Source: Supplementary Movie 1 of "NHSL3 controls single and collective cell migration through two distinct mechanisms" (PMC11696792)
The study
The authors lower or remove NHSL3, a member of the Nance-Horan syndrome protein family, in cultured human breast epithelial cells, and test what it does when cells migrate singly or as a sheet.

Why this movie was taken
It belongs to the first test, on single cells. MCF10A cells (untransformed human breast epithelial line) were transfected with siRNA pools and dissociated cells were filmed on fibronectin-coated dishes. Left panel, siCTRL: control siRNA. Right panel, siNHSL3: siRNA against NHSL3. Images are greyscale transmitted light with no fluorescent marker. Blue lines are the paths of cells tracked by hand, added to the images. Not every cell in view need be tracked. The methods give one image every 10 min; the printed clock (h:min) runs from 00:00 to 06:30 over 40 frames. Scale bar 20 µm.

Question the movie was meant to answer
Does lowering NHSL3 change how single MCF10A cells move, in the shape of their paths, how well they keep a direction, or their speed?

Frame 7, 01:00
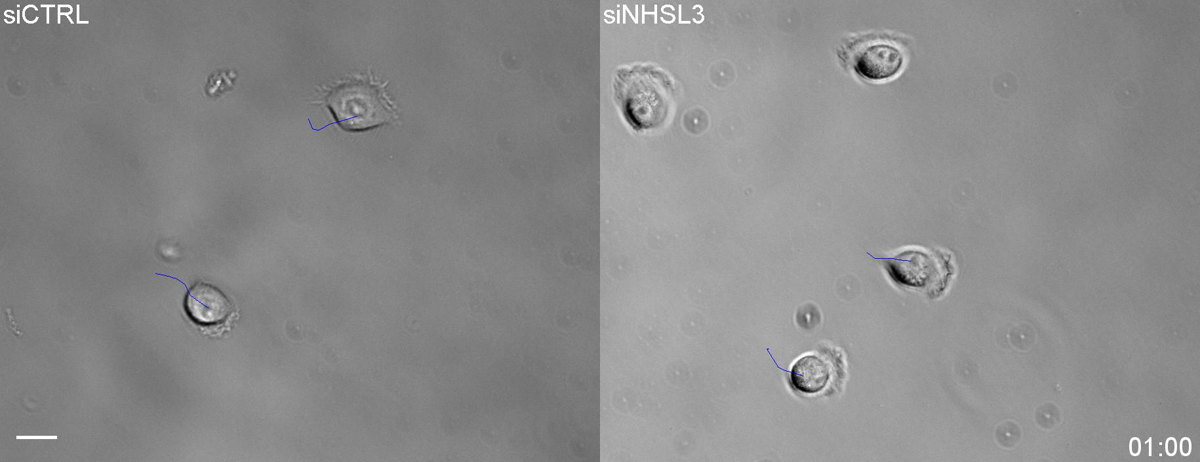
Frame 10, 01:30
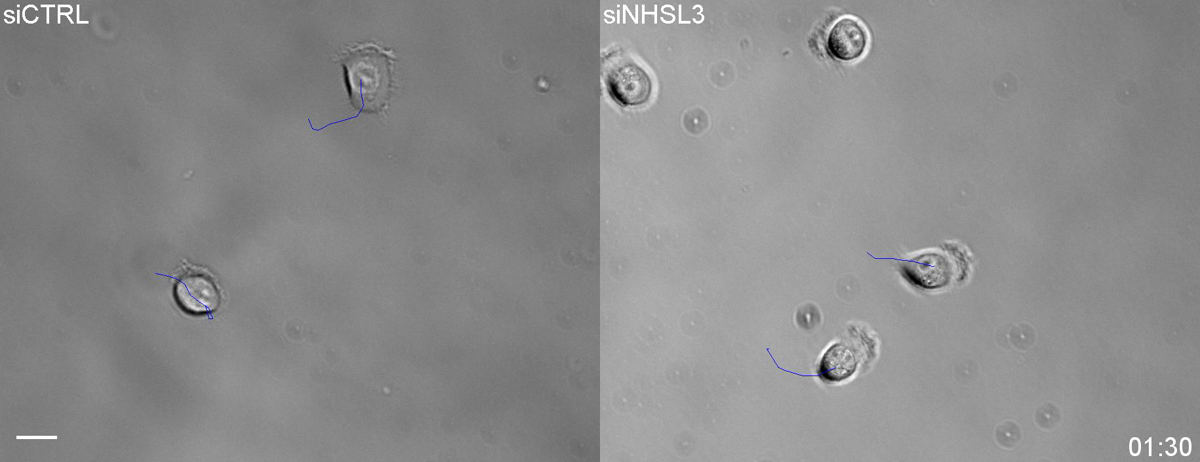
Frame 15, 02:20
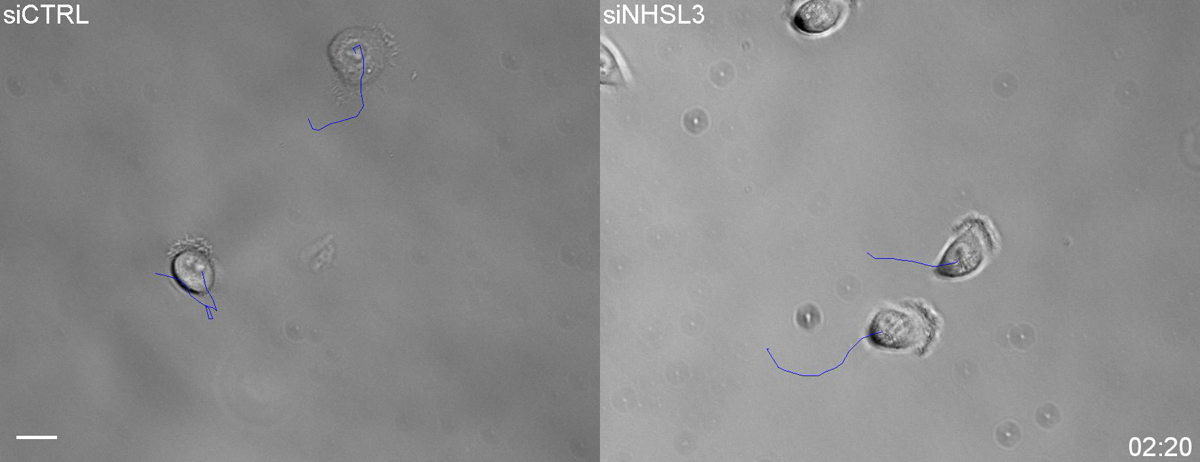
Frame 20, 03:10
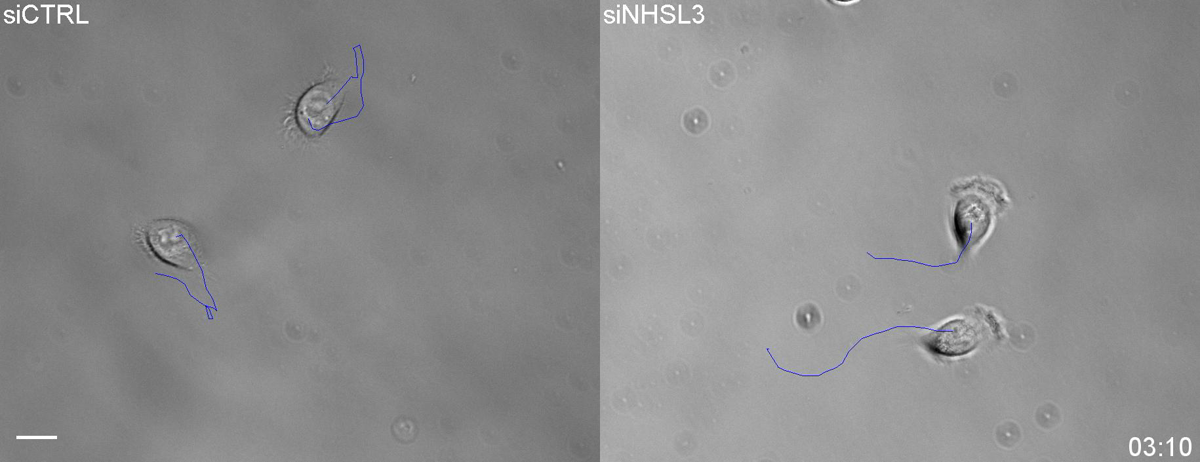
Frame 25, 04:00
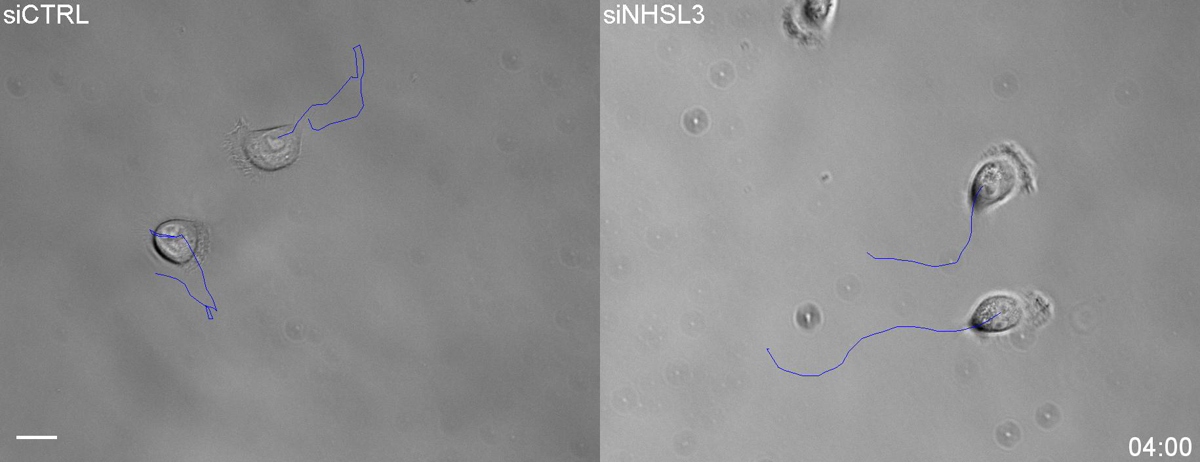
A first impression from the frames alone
Depleted cells gain net distance by keeping a front, without clearly moving faster. Seen: the tracked siNHSL3 cells draw smooth, open paths, while the tracked controls fold back and tangle. Measured roughly in the earlier notes: net distance is about 130 and 175 µm against 30-35 µm, with overlapping speeds of about 0.4-0.6 µm/min. Inference: NHSL3 may normally permit a front to be lost or replaced, rather than setting how fast protrusion pulls the cell. Established: the relative NHSL1 restrains persistence. Only two tracked cells per condition, and knockdown is not shown.

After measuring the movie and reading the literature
NHSL3-depleted cells move straighter, not necessarily farther
In this movie both tracked cells with less NHSL3 keep their ruffling front pointing roughly one way and travel far, unlike both tracked control cells, but the paper's own 60-cell plots show that such cells are slower and on average get no farther than controls over three hours.

The finding has two parts: depleted cells keep a direction rather than speed up, and they thereby gain net distance. The first is published. The second holds for 2 of 2 tracked cells here but not for the paper's MCF10A population. The test that the front idea needs, blinded front direction in many cells, could not be run.

In the movie the contrast is strong. The hand tracks gave net displacements of 32 and 35 µm for the two controls and 131 and 176 µm for the two depleted cells, with overlapping speeds of 0.40-0.62 µm/min. Direction autocorrelation at 50 min was about 0 against 0.8. Segmentation agreed and debris did not drift. Of two untracked depleted cells, one moved straight and one, clipped by the frame edge, did not.

Is a front really kept? Controls are polarised at most moments. The difference is durability: control fronts jumped by more than 90° in 7 and 11 of 39 intervals, depleted fronts in 2 and 0. The centre mark sat further from the cell centroid in depleted cells, which may flatter this result. That front durability causes the straight path is inferred.

In other movies, 7 of 10 depleted cells exceeded both controls of their movie at 50 min: 3 of 4 in Movie 2, 2 of 2 in Movie 3, 2 of 2 in Movie 8 (only 1 of 2 at 10 min), and 0 of 2 in Movie 6, where one track was partly recovered. Net distance was less consistent; one Movie 2 KO cell looped and ended 21 µm from its start.

The paper states that persistence rises and speed falls, with 60-cell curves and a western blot. Supplementary Fig. 1a shows mean square displacement at 180 min of about 10,200 µm² with siNHSL3 and 13,700 with siCTRL, the opposite of this movie; KO clones match parental cells and only HME1 gains. The displayed controls, at 2,694 and 864 µm², are far below their population mean, so these cells exaggerate the difference in distance.

The nearest precedent outside the paper is NHSL1, whose loss raises persistence and steadies lamellipodia without changing protrusion speed, although cell speed rises. Persistence separating from speed and displacement is known for this pathway.

What remains is a small, weakly sampled addition, that front durability rather than momentary polarity differs, and a caution against reading net distance from this movie.

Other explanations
1. Faster movement explains net distance. Against: in 2 of 2 cells speed overlaps or is below controls, and the paper reports lower speed. Under 0.03.
2. Displayed controls are atypical, enlarging the contrast. For: their MSD at 180 min is 2,694 and 864 µm² against a population mean near 13,700; 50-min autocorrelation near 0 against about 0.40. The two siNHSL3 cells (4,038 and 8,850) are also below their population mean of 10,200, but less so. How cells were chosen is unknown. About 0.8 for the size of the distance gap; it cannot explain the 60-cell persistence result.
3. Hand-tracking jitter or stage drift. Against: debris fixed, automatic segmentation agrees. Under 0.03.
4. Slower cells simply turn less per hour. For: speed falls with persistence in MCF10A. Against: HME1 gains persistence with no speed change (p=0.16). About 0.1.
5. Local environment or neighbours steer the cells. One field each; both siNHSL3 cells travel right. Not testable; about 0.05.
6. Front measure biased by where the centre was marked or by panel optics. Possible; would weaken only the front part. About 0.2.

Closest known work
Nearest: PMC11696792 (opened; source): same cells and movie; reports persistence up, speed down, plots MSD. Left as new: only a front-direction time course in 2 + 2 cells.
PMC8478917 (passages opened): NHSL1 loss in B16-F1 raises persistence by about 50%; protrusion speed is unchanged and NHSL1 is concluded to reduce stability of lamellipodial protrusion. Differs: other family member, cell speed rises 52%, linked to Scar/WAVE.
PMC10272187 (passages opened): persistence is the primary target of RAC1-WAVE-Arp2/3, while speed and MSD change inconsistently.
PMC8073056 (passages opened): Arpin consistently changes persistence, not speed or MSD.
PMC8810855 (abstract only): Arpin controls persistence by interrupting a Rac-WAVE-Arp2/3 feedback loop.

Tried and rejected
Measurements against the reading:
- Movie 6: 50-min autocorrelation 0.25 and 0.36 in KO against 0.51 and 0.37 in parental cells, the wrong direction (the 0.36 track was only partly recovered).
- Movie 2: one KO2 cell at 0.29, no better than a parental cell at 0.30; another KO2 cell ended 21 µm from its start.
- Movie 8: 10-min autocorrelation 0.66 and 0.21 in siNHSL3 against 0.27 and 0.31 in controls; net 95, 47 against 77, 53 µm.
- One untracked siNHSL3 cell wandered.
Limits: Movie 8 siL1 'b' duplicated 'a' and was discarded. Movie 3 tracks give about half the published HME1 speed with a 20 µm bar, so only ratios and comparisons within the movie are used. The front vector misreads some frames, for example K_mid f9. Population values were read by eye.

